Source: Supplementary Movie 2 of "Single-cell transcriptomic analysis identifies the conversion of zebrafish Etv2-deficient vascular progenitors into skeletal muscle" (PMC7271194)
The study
Etv2 is a transcription factor needed for blood vessel and blood development. The authors use single-cell RNA sequencing and live confocal imaging to compare etv2-expressing cells in embryos with one or both etv2 copies disrupted.

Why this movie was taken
It follows labelled cells in a living heterozygous embryo (etv2ci32Gt+/-; UAS:GFP, as printed in the first frame), which keeps one working etv2 copy; homozygous mutants are filmed separately for comparison. Gal4 inserted into etv2 drives UAS:GFP, so green marks cells that express or have expressed etv2; GFP may persist after etv2 is switched off. There is one panel, with no second marker. Filming starts at the 9-10-somite stage, when vascular and blood progenitors lie on both sides of the embryo in the lateral plate mesoderm. Anterior is left. The supplement lists the view as dorsolateral; Movie 1 is a lateral view of the same genotype, and the frames alone do not settle which this is. No clock or scale bar is visible in the frames supplied; frame interval and total duration are not stated.

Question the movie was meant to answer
Where do the GFP-positive cells go over time, and do their shape and arrangement change?

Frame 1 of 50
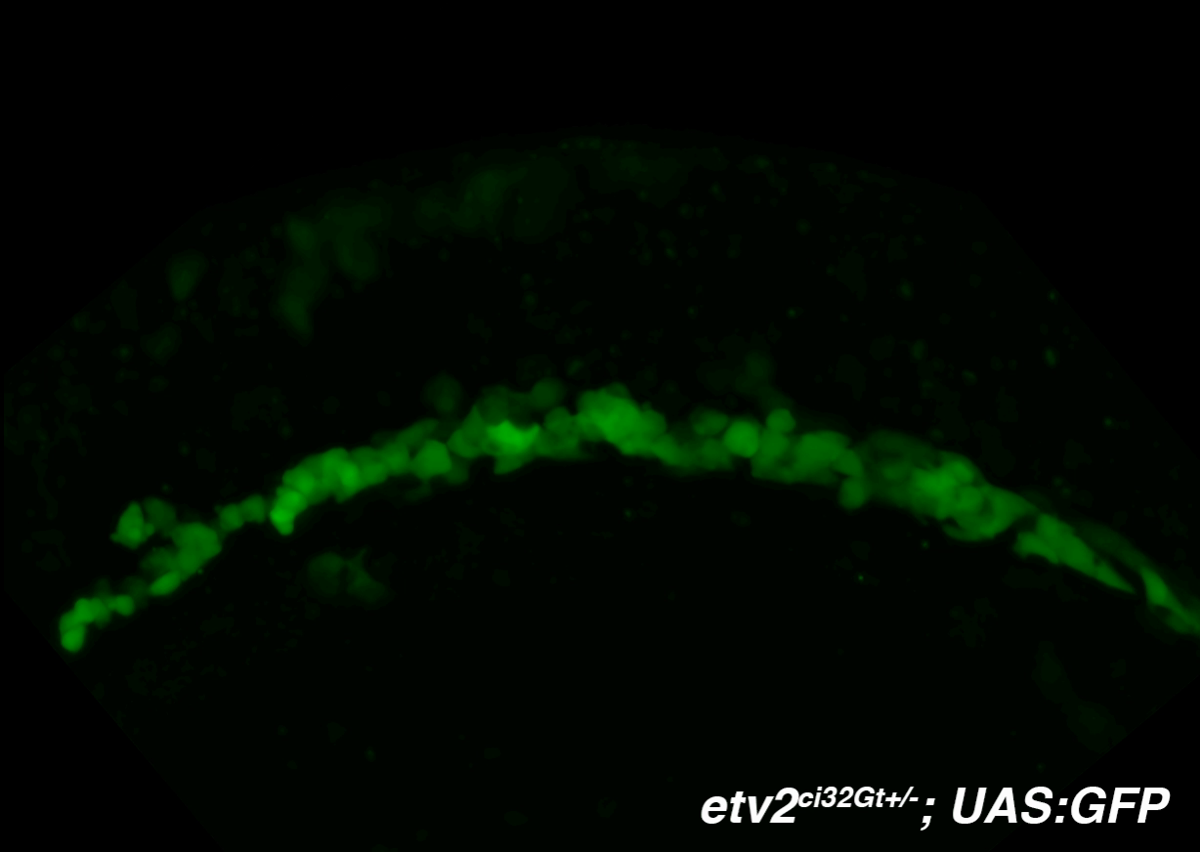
The vascular and blood progenitors are still gathered in a lateral plate stripe, before any obvious vessel has formed. Etv2, an ETS-family transcription factor, switches on the endothelial programme and also supports blood formation. From other zebrafish work, many trunk angioblasts leave this stripe, move to the midline beneath the notochord and assemble the dorsal aorta and cardinal vein, while neighbouring progenitors form blood. Here one working etv2 copy remains, so the movie asks how GFP-positive cells move and reshape when Etv2 is still made, as a reference for the homozygous mutants.

The labelled cells now form an almost continuous cord along the body axis, mostly one to a few cells wide. Most are rounded or polygonal and pressed together, while those toward the posterior end look more drawn out along the cord. A few dimmer cells sit along its upper edge, probably the dorsal or medial side; they could be early leavers, or cells that have only recently accumulated GFP. Brightness differs between neighbours, but Gal4/UAS delay and uneven UAS expression make it a poor measure of current etv2 activity. The faint patches away from the cord may be out-of-focus labelled cells, perhaps of the opposite stripe, or background fluorescence.

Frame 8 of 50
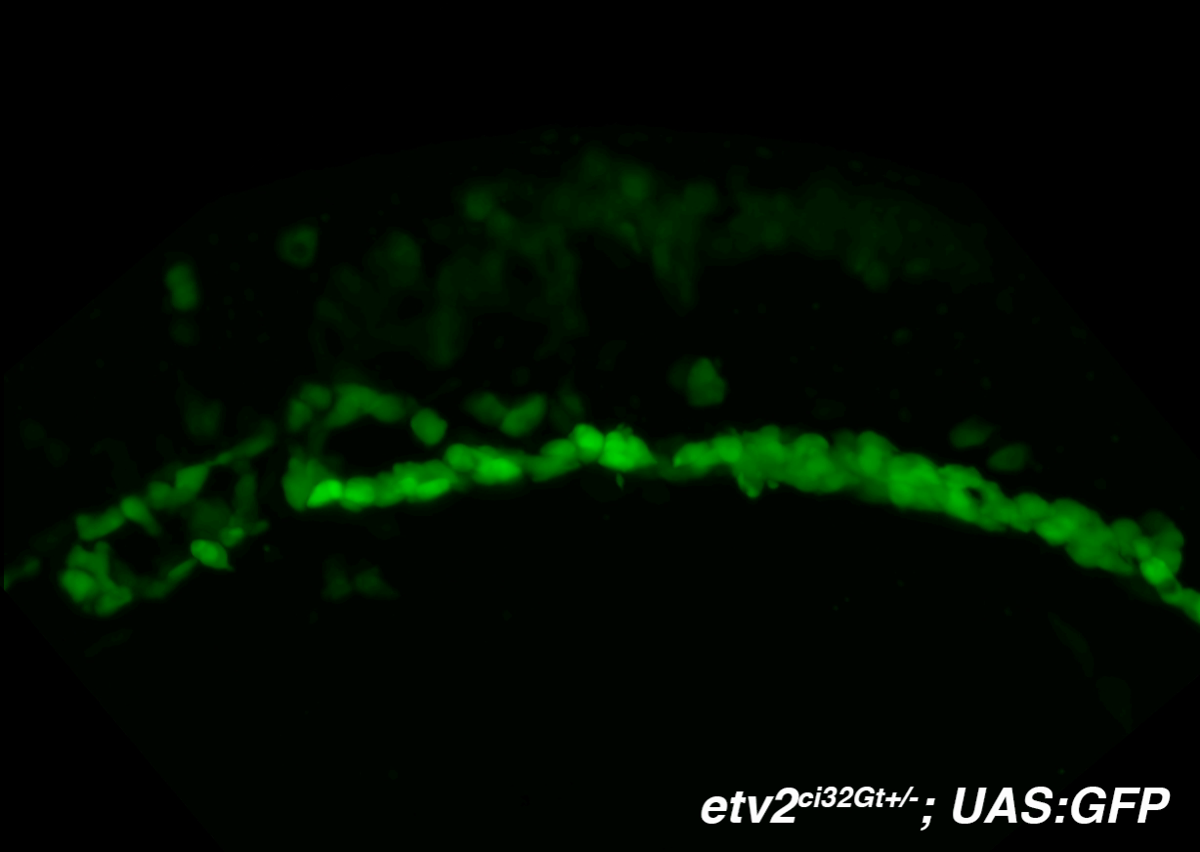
Part of the progenitor population is leaving the stripe, beginning toward the head, as expected if angioblasts are heading for the midline while other cells stay behind. The dimmer cells noted along the upper edge now stand apart as a loose second row, which supports the early-leaver reading. The cord beneath them has thinned, to roughly half its starting width in mid-trunk, as a stripe losing cells should; most of its small sideways shift is shared with nearby tissue and is not its own movement. Some cells stretch into thin bridges before the row separates, suggesting active crawling with contacts kept. In other zebrafish work, Elabela, helped by Apelin, guides angioblasts medially (PMC4468421); this movie does not test that.

The most anterior cells have spread from a clump into strands around an unlabelled space, and a gap has opened between them and the main cord. This is probably early vascular network assembly; the space need not be a lumen. Posteriorly the cord stays thick and its cells compact, with only a few dim cells just above it. The faint distant band has extended posteriorly, perhaps the opposite stripe coming into view or accumulating GFP.

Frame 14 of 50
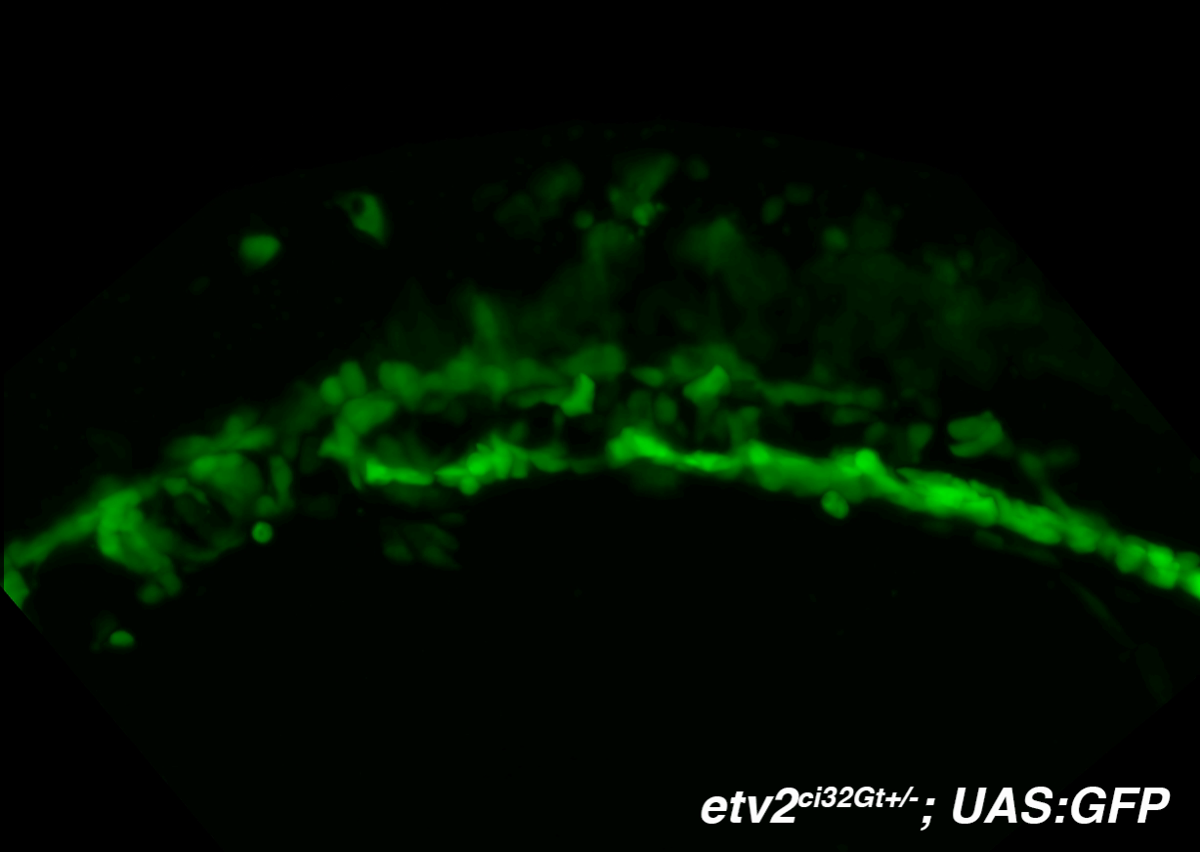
Angioblast departure has become a broad movement that spreads from the head toward the tail, the order also reported for midline angioblast migration in other zebrafish work (PMC8863375). The loose second row has filled into a nearly continuous band over much of the trunk, while farther back cells are only starting to separate, some still joined to the stripe by a slender strand. The band is probably the first axial vessel, most likely the dorsal aorta, assembling at the midline. The faint distant cells have drawn closer to it in fairly evenly spaced columns, which fits the opposite stripe converging through the gaps between somites, the known angioblast route (PMC4468421), although embryo turning could contribute. Some labelled cells stay behind where that haze began.

Cells between the two rows keep bridging contacts, and a curved column joins them at the anterior end. The remaining stripe has thinned as its rounded cells stretched along the axis, so stay-behind cells reshape too; their vein or blood fate is unresolved.

Near the head, the network thickens around its spaces. A bright cell on its lower strand rounded up and became two similar round cells between frames 9 and 10, most likely a division. One then returned to the strand while the other came to lie free beneath it, possibly an early blood cell.

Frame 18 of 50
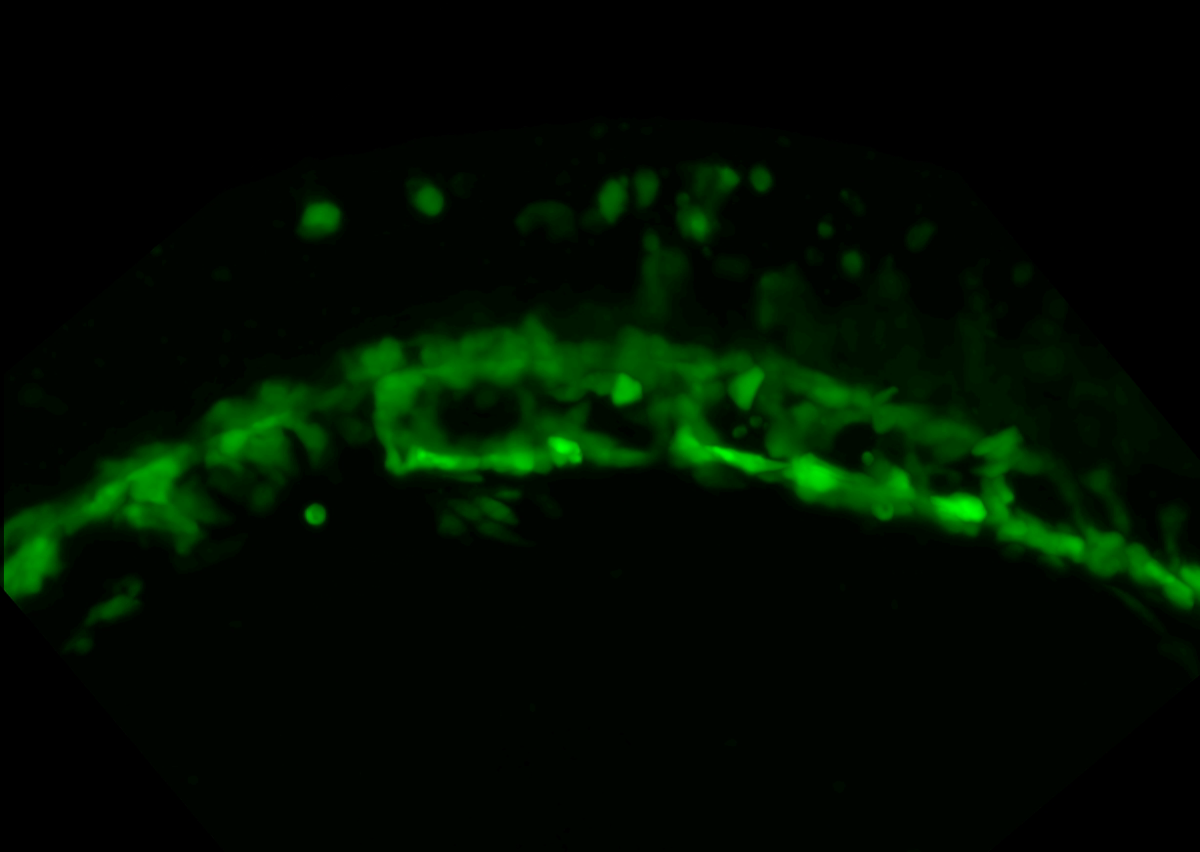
The angioblasts are now consolidating the second row while recruitment continues toward the tail. Cells in the anterior trunk have packed from separate lumps into a broad, almost unbroken band, probably the dorsal aorta's cord. The hazy cells beyond it have drawn in and merged with its edge there, while farther back they still stand off as columns. This strengthens the case that the opposite stripe contributes, though overlap in depth could mimic joining.

Farther back, cells have moved out of the compact stripe and linked into the band, leaving a thinner stripe and a ladder of bridges. Cell-cell adhesion probably lets them migrate as a connected sheet. The rounded spaces between the rows are most likely gaps between the two cords rather than lumens. Beneath the anterior stripe, two dim cells present since the start have become a fan of several spindles, by division or as more cells accumulate GFP.

Toward the head, the network's main open space has largely closed as its cells gathered into a denser strand, so that loop was transient. Below it, a small flattened cell stretched along the axis as another appeared behind it, consistent with crawling vascular or myeloid cells. The free round cell stayed round.

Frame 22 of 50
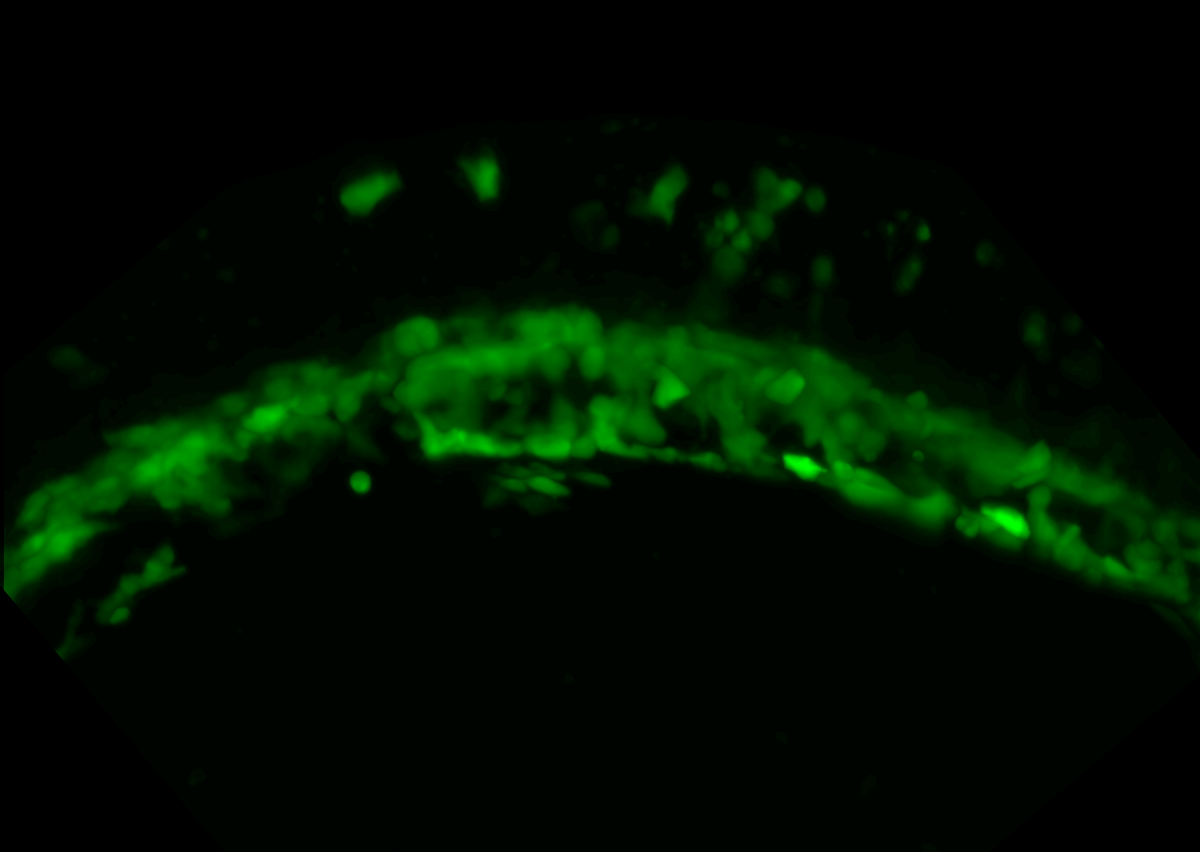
Angioblasts are still leaving the stripe, and they are now filling the space between the two cords, which supports the view that the open spaces were gaps rather than lumens. In the anterior trunk, a bright cell and its neighbours at the stripe's upper edge pushed up as a column that met the band, while other cells spread into the main gap and broke it into small pockets. Overlap in depth may exaggerate the filling.

The stripe is paying for this recruitment: its middle stretch has thinned to a thread. A cell beside the break there extended a slender process along the axis and rejoined the posterior stripe, so stay-behind cells probably restore continuity by stretching and re-adhering. Beneath it, the fan of spindles has drawn closer to the stripe. Farther back, the band has thickened, continuing the head-to-tail progression.

The anterior strand stays dense, and the stretched cells below it now form a short chain with a tailward process. The free round cell mostly shifts along with the surrounding tissue, giving no clear sign of crawling. Well dorsal to the band, near the opposite stripe's earlier level, some labelled cells have become clusters of small round bodies, probably dying cells, while larger ones change shape; their identity is uncertain.

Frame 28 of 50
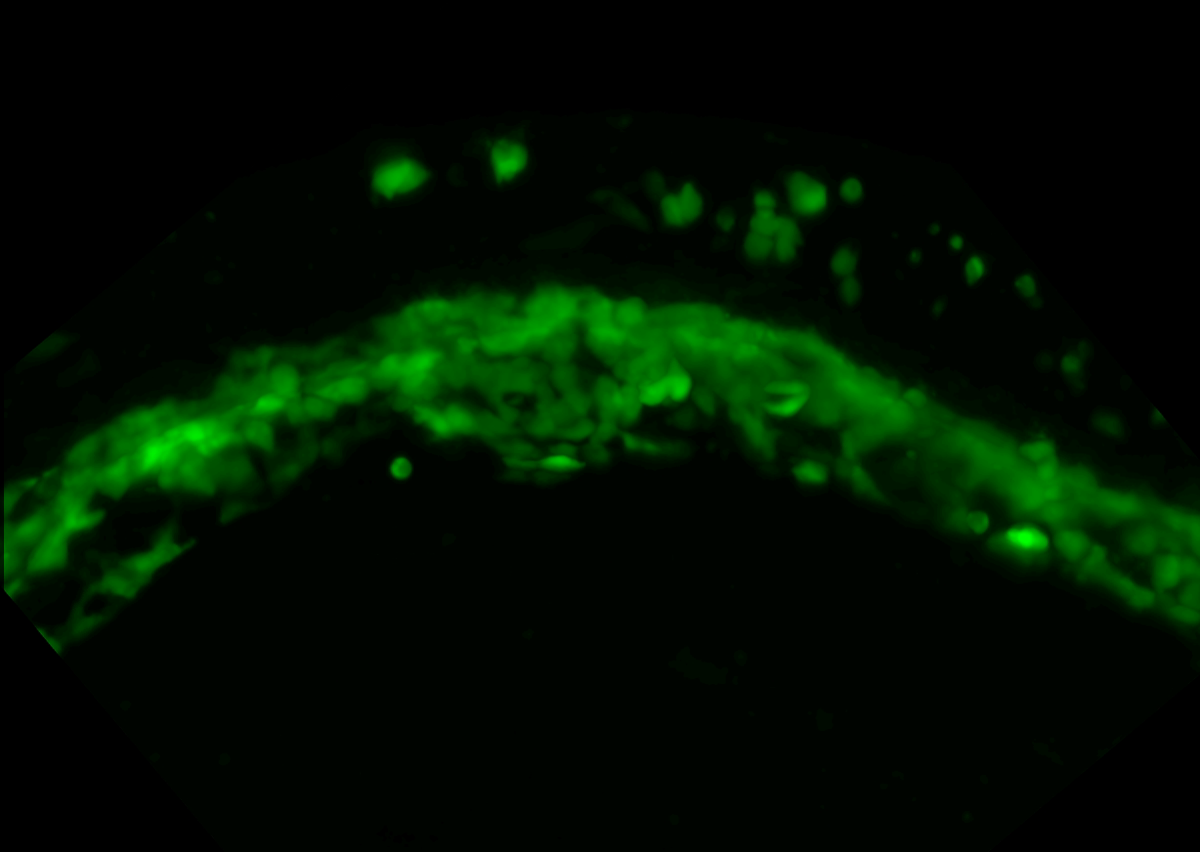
The separate lateral stripe is now dissolving in the trunk as its remaining cells are drawn into the midline band, which has become a thick, multi-cell sheet. In the anterior trunk the bright lower cord broke into individual cells that shifted up and filled most of the gap, leaving small pockets. Its thin middle stretch snapped early, with a few small labelled fragments at the break, so stretching did not restore continuity for long. The fragments could be torn processes or dying cells. The fan of spindles has now reached the sheet's underside, so the bright spindle there came from below and is not a remnant of the stripe.

Within the sheet, an angular bright cell became two rounded lobes, possibly a division, and another labelled profile curved around a dark slit. That slit could be an early lumen or just a gap between cells.

Toward the head, the chain of stretched cells below the dense strand has grown into a small mesh with openings and a thin bridge to the strand, which favours a vascular over a myeloid reading for them. The free round cell stays round and mostly drifts with the tissue. Many scattered dorsal cells have become rounder and others remain as small fragments, arguing against their forming vessel, while two dim spindles along the trunk now lie between them and the band.

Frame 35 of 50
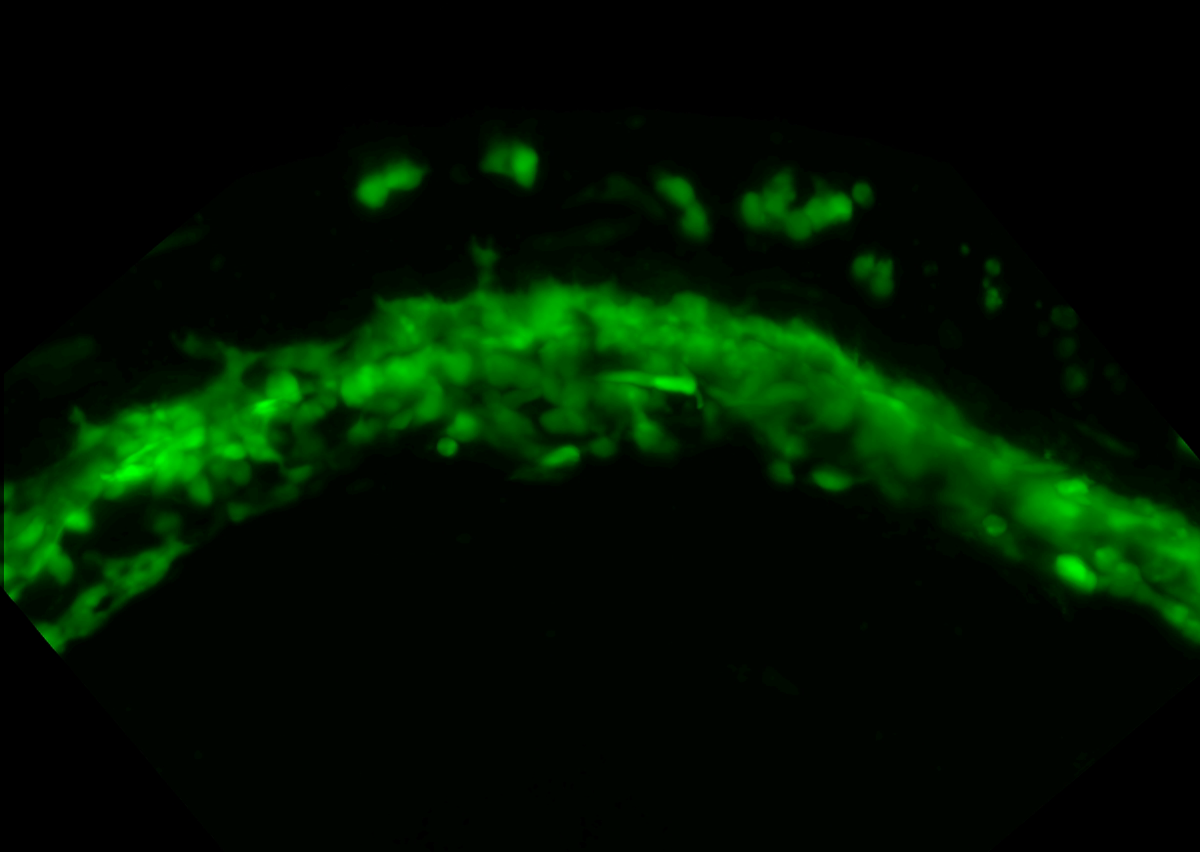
The midline band is switching from collecting cells to sprouting, so it now behaves like a vessel. In the anterior trunk, dorsal-edge cells send slender projections into the unlabelled tissue above; one has grown into a stalk with a forked tip, and others stand further toward the head. These are probably the first intersegmental sprouts, with filopodia at their tips. In other zebrafish work, Vegf draws such sprouts from the dorsal aorta. More posteriorly the edge bears only short spikes, fitting a head-to-tail sequence.

Within the band, cells align along the axis. The bright cell that became two lobes still reads as two bodies, a brighter oblong one and a dimmer spindle stretching headward from it. Their persistence supports a division, though a neighbour emerging from overlap would look the same. The curved profile lost its slit within a few frames, weakening the lumen reading. Below the band, rounded cells sit individually and could be vein or blood progenitors.

The free round cell moved up to the band's underside while neighbours barely shifted, so it was not simply drifting. The brighter dorsal cells keep clumping and changing shape without joining the vessel, and the dim spindles beneath them persist.

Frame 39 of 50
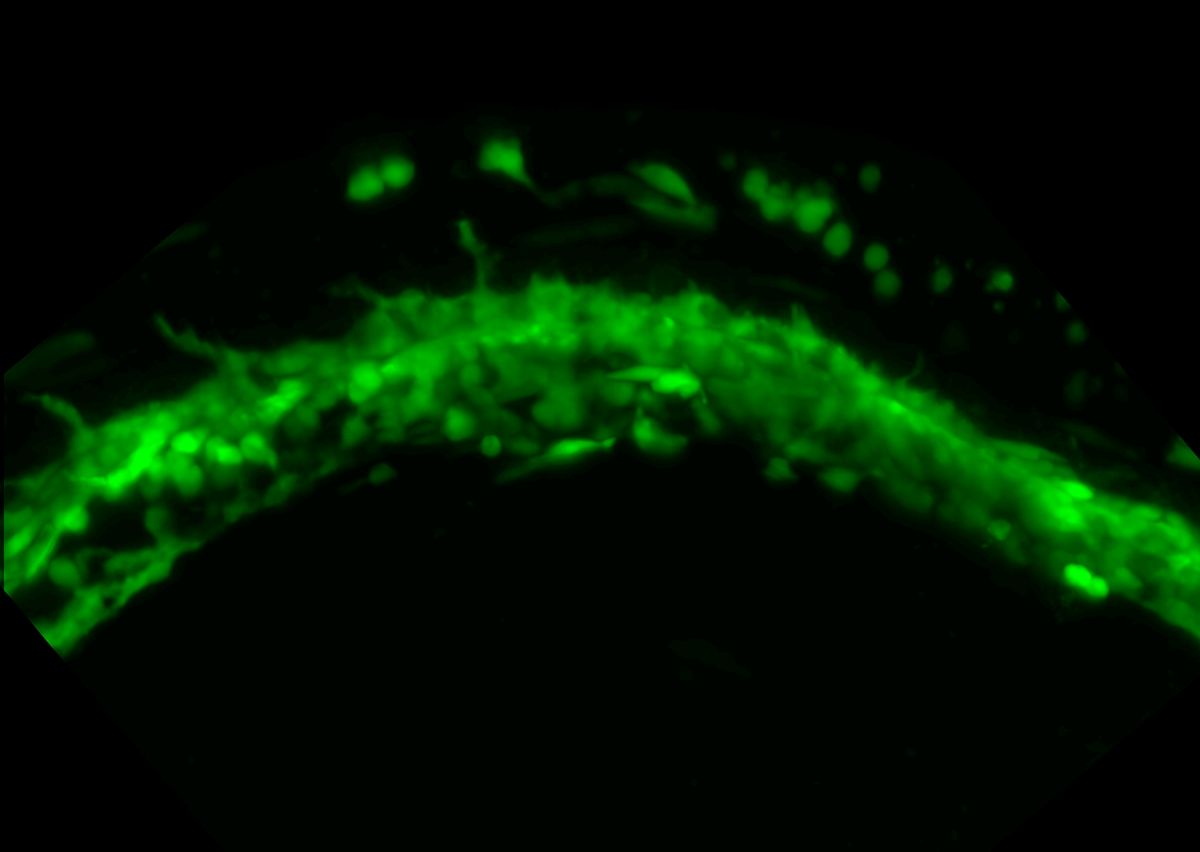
The axial vessel is now clearly sprouting, which supports the intersegmental reading. In the anterior trunk, at least three projections kept lengthening away from the band across successive frames, and the forked one became a taller, narrow stalk still joined at its base. Filopodia probably guide each tip cell while the stalk stretches behind. Farther back, the edge bears short spikes and, by the end, one fine curved process, so sprouting is spreading tailward.

Beneath the band, some anterior cells stand out as separate rounded bodies, while one trunk cell, part of the fan that came up from below, drew out into a thin axial spindle. These differing shapes may reflect blood and vein fates, but GFP cannot distinguish them. A bright posterior cell at the lower edge became a larger and a smaller adjoining lobe that persisted, possibly a division, though a neighbour sliding into view would look similar.

The dorsal clumps separated into rounder cells, but others lengthened. One grew a long tail-directed process, and next to it a bright clump drew out into two overlapping spindles along the trunk, alongside the dim spindles already there. These shapes resemble young muscle fibres; no muscle marker confirms it. Small fragments farther back are probably remains of dying cells.

